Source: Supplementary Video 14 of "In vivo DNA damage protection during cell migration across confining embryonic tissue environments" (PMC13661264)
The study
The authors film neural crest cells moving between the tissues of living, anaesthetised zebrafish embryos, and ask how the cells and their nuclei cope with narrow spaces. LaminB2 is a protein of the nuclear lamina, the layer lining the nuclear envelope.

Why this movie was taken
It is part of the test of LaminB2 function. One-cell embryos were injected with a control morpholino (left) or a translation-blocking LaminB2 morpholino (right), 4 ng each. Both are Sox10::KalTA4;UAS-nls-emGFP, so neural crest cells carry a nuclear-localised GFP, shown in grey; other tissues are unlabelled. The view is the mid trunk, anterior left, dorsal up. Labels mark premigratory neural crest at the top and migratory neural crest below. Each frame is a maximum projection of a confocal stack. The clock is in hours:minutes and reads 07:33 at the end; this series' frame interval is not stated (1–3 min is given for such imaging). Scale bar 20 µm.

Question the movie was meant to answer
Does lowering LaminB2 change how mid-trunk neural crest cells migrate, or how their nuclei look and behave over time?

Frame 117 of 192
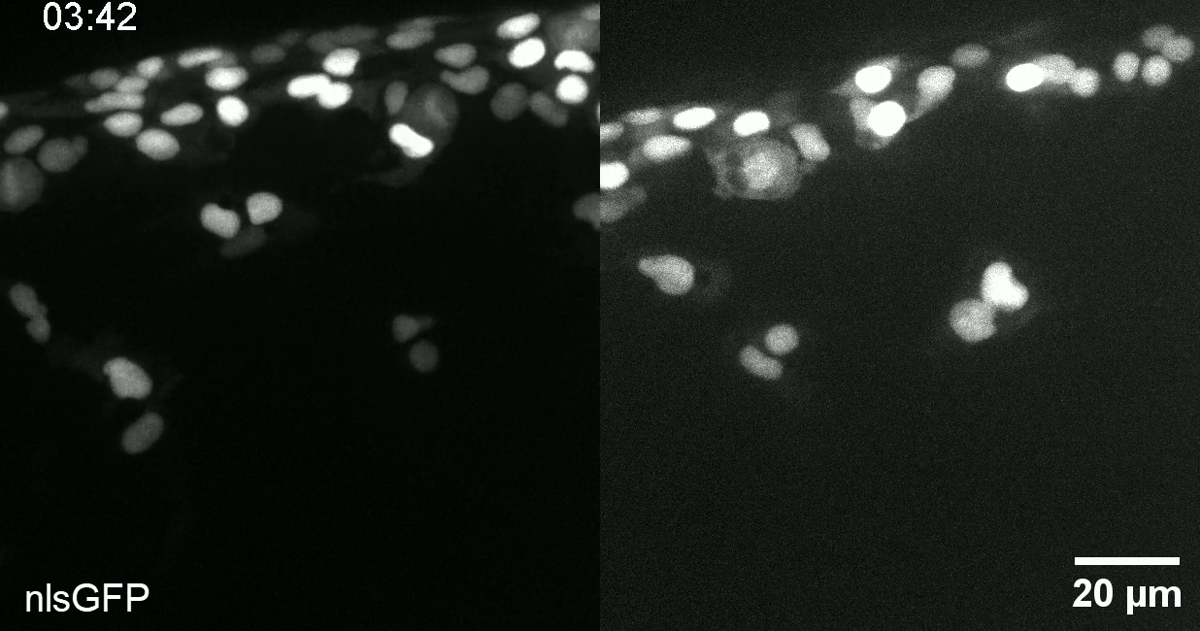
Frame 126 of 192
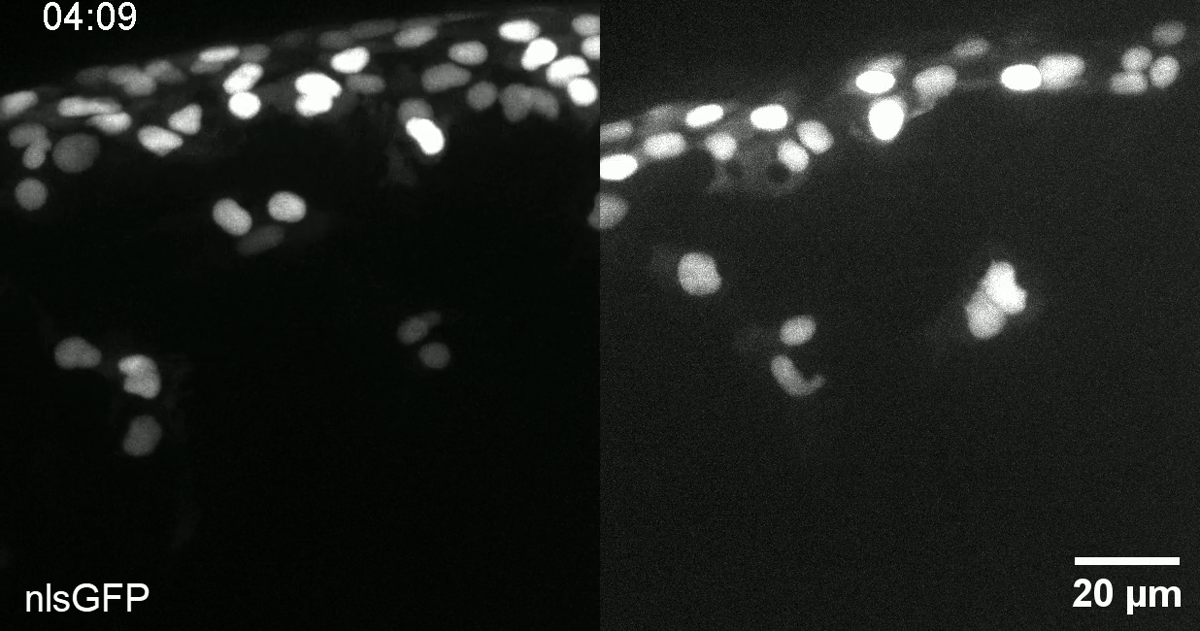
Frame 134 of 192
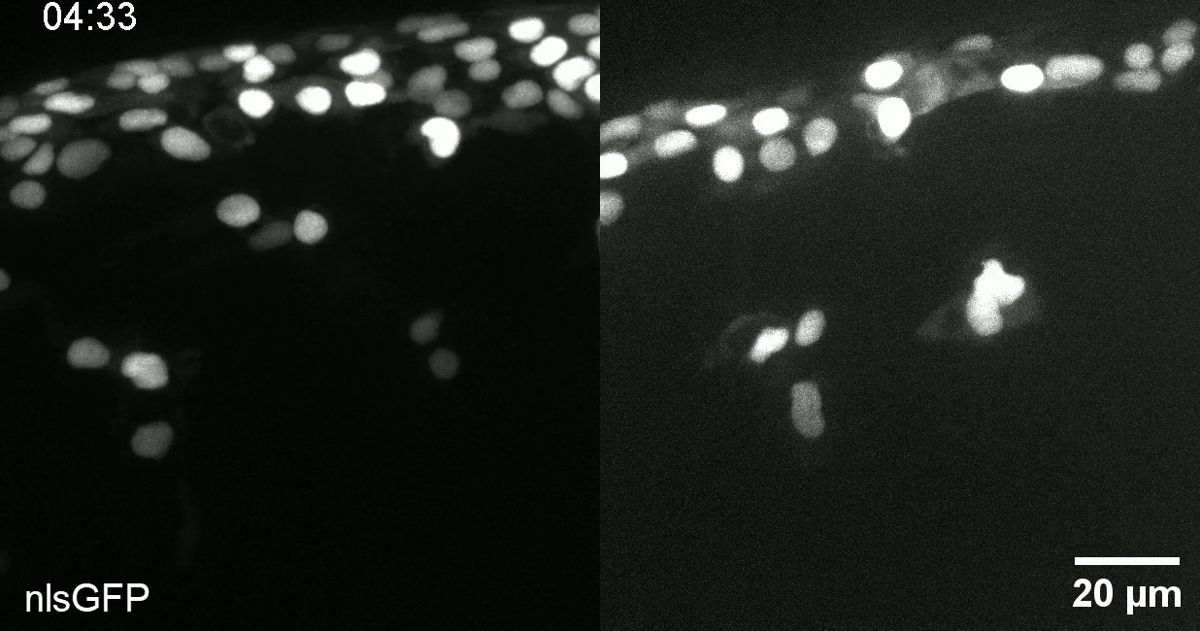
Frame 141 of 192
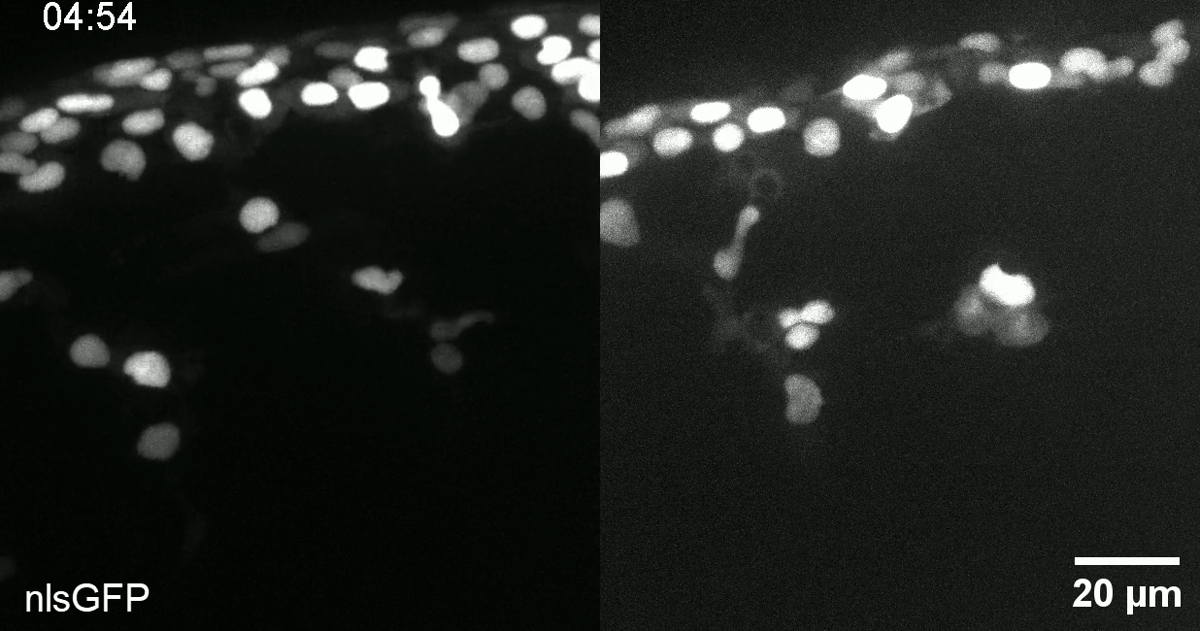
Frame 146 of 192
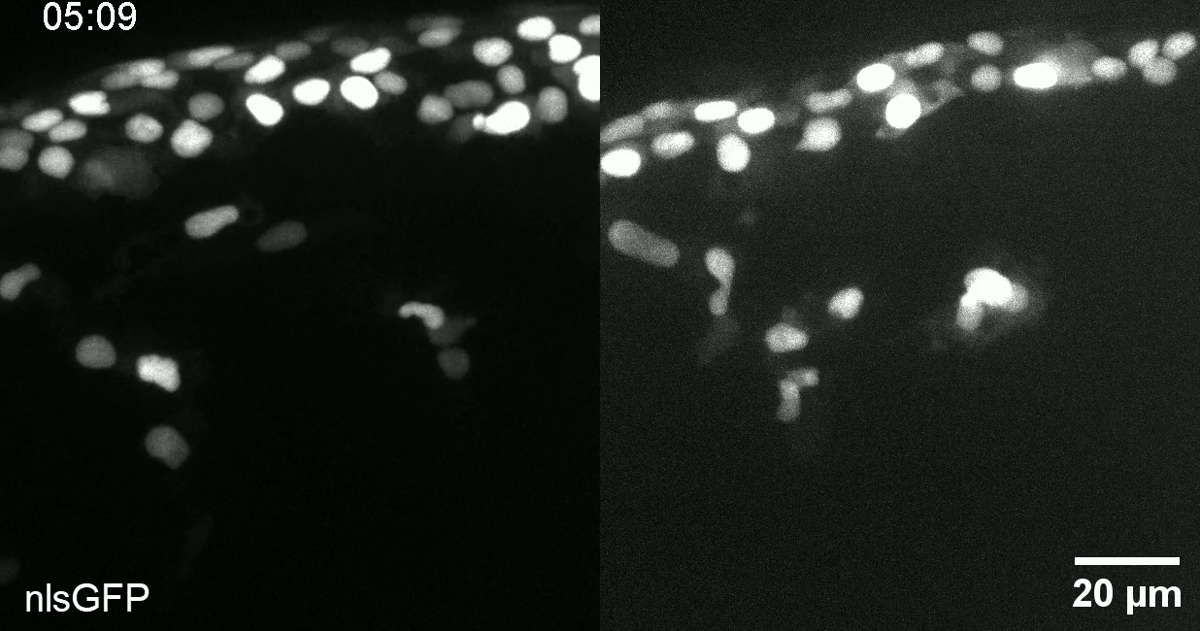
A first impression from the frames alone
Reporter-free round bodies persist through mitosis and appear to lodge at the rear of a squeezing daughter. Seen: round dark bodies sit in the cytoplasm of the dividing cell (03:33-04:00), and one lies near each daughter at 04:09-04:15. When the posterior daughter threads its nucleus ventrally, a ring around a dark body about 4 µm wide stays dorsally (04:54-05:00) and then collapses by 05:09. A faint dark body also remains under the non-migrating sister to about 05:27. Zebrafish crest cells are known to engulf debris, so these may be phagosomes or vacuoles shared between daughters. Inference: a stiff engulfed body could be a second bulky cargo that must pass the gap or be dropped, and it could delay rear retraction.

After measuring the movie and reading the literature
Dark cell bodies trail a squeezing nucleus
In one of seven neural crest cell divisions examined, the cell held dark round bodies about 3-4 µm wide, one near each new nucleus, and a similar body later trailed behind one daughter's squeezing nucleus; similar bodies occur in the control embryo, and what they are and whether they slow the cell are untested.

The decisive tests cannot be run here: the movie has one nuclear reporter in projection, with no membrane, debris or lysosome label and no matched cells for passage time. What the bodies are, and whether they hinder migration, is untested.

What is seen is real. In the LaminB2-morphant half, one cell below the dorsal row divides at about 03:33-04:00. Nuclear GFP spreads through the cytoplasm at mitosis and reveals round spots that exclude it. By telophase two are obvious, one near each new nucleus, about 3.3 and 4.2 µm wide. Their fit scores at frames 124-127 are 15-29, against at most 3.1 in empty field, a lenient null because it searched a smaller area. They shift within the rounded cell, which suits an internal compartment. This is 1 of 7 divisions examined; the other six, three per side, show none by eye.

Later the posterior daughter's nucleus moves about 19 µm ventrally in 18 min. Behind it, at 04:48-05:00, is a ring round a dark core 2.8-4.1 µm wide. It is a crescent at 05:03, inside the null, and gone by 05:06, leaving a small remnant that moves ventrally. A faint spot stays under the stationary sister to about 05:24. For about 20 min, frames 131-137, neither body can be followed, so it is inferred from size and position, not shown, that the ring is the inherited body.

The feature is not peculiar to this knockdown. The control embryo has a premigratory body of about 4 µm and another of 5-6 µm beside a migratory nucleus from about frame 155 to 191. A second morphant cell leaves a ring behind its nucleus, then shows a dark loop in its new position; several of its fits are near the null. I did not count all nuclear passages, so no frequency follows.

I favour a large endocytic or phagocytic compartment, but a loop of thin processes is a strong rival for the rear ring. The idea that a stiff cargo lodges and delays the rear is not supported: the ring vanished within about 9 min of nuclear clearance, and no body was found in the daughter afterwards, in a crowded field.

The searched paper text does not mention such bodies; its figures were not supplied and most supplement pages stay unseen. Five other movies gave no clear example, a weak negative. The nearest opened result is debris-laden zebrafish macrophages that become vacuolated and slow (PMC4819607). In sum, a genuine but rare sighting with a probably ordinary identity.

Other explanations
1. Loop of thin rear processes, or cytoplasm round an external process or unlabelled cell: about 0.4 for the rear ring. For: it opens to a C-shape at 144, as the second cell's does at 131-132; no membrane label; tracking gap. Against: a similar-sized body lay beside that nucleus in telophase.
2. Unlabelled neighbour seen in projection: about 0.05. Against: small, mobile, one near each daughter.
3. Noise or display artefact: below 0.03 for the telophase bodies (scores 15-29 at frames 124-127); about 0.05 for the rear ring (7.7-14.0 at 139-143), given a lenient null with maximum 3.1.
4. LaminB2 loss or morpholino toxicity as sole cause: below 0.1, since the control embryo has such bodies. The control embryo also received a morpholino, so an effect of injection in general is not excluded; one embryo per side says nothing about frequency.
5. Nuclear bleb or chromatin exclusion: unlikely; the bodies lie in cytoplasm away from the bright nuclear region.

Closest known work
Nearest opened: PMC4819607 (passages read): zebrafish macrophages become vacuolated after engulfing debris, slow temporarily and recover within 4 h; snapc1b mutants stay vacuolated and immotile. Same: large vacuoles in migrating zebrafish cells. Differs: macrophages, LysoTracker used, motility measured; the passages I read do not concern nuclear squeezing or division. What is left as new is only descriptive: dark bodies near each daughter of one dividing crest cell, and a similar ring behind a squeezing nucleus.
PMC8836802 (abstract only): lysosomes unequally inherited in human neural stem cells. PMC7612538 (abstract only): efferocytosis tracking in fly macrophages.
From memory, not found by search and so only a lead: zebrafish migratory neural crest cells phagocytose dead cells (Kucenas laboratory, Cell 2019); if right, phagosomes in these cells are expected. Searches on cargo and constriction found no direct match.

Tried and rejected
A local-minimum tracker drifted into background; its numbers are not used and bounded circle fits replaced it. Tracing the body through frames 131-137 failed under nuclear glare. No body was found beside the daughter after passage. Membrane/dextran Videos 2 and 3 showed no membrane-lined body that I could identify. Passage times were not compared, too few cells. The empty-field null used a narrower search than the data and was not repeated.

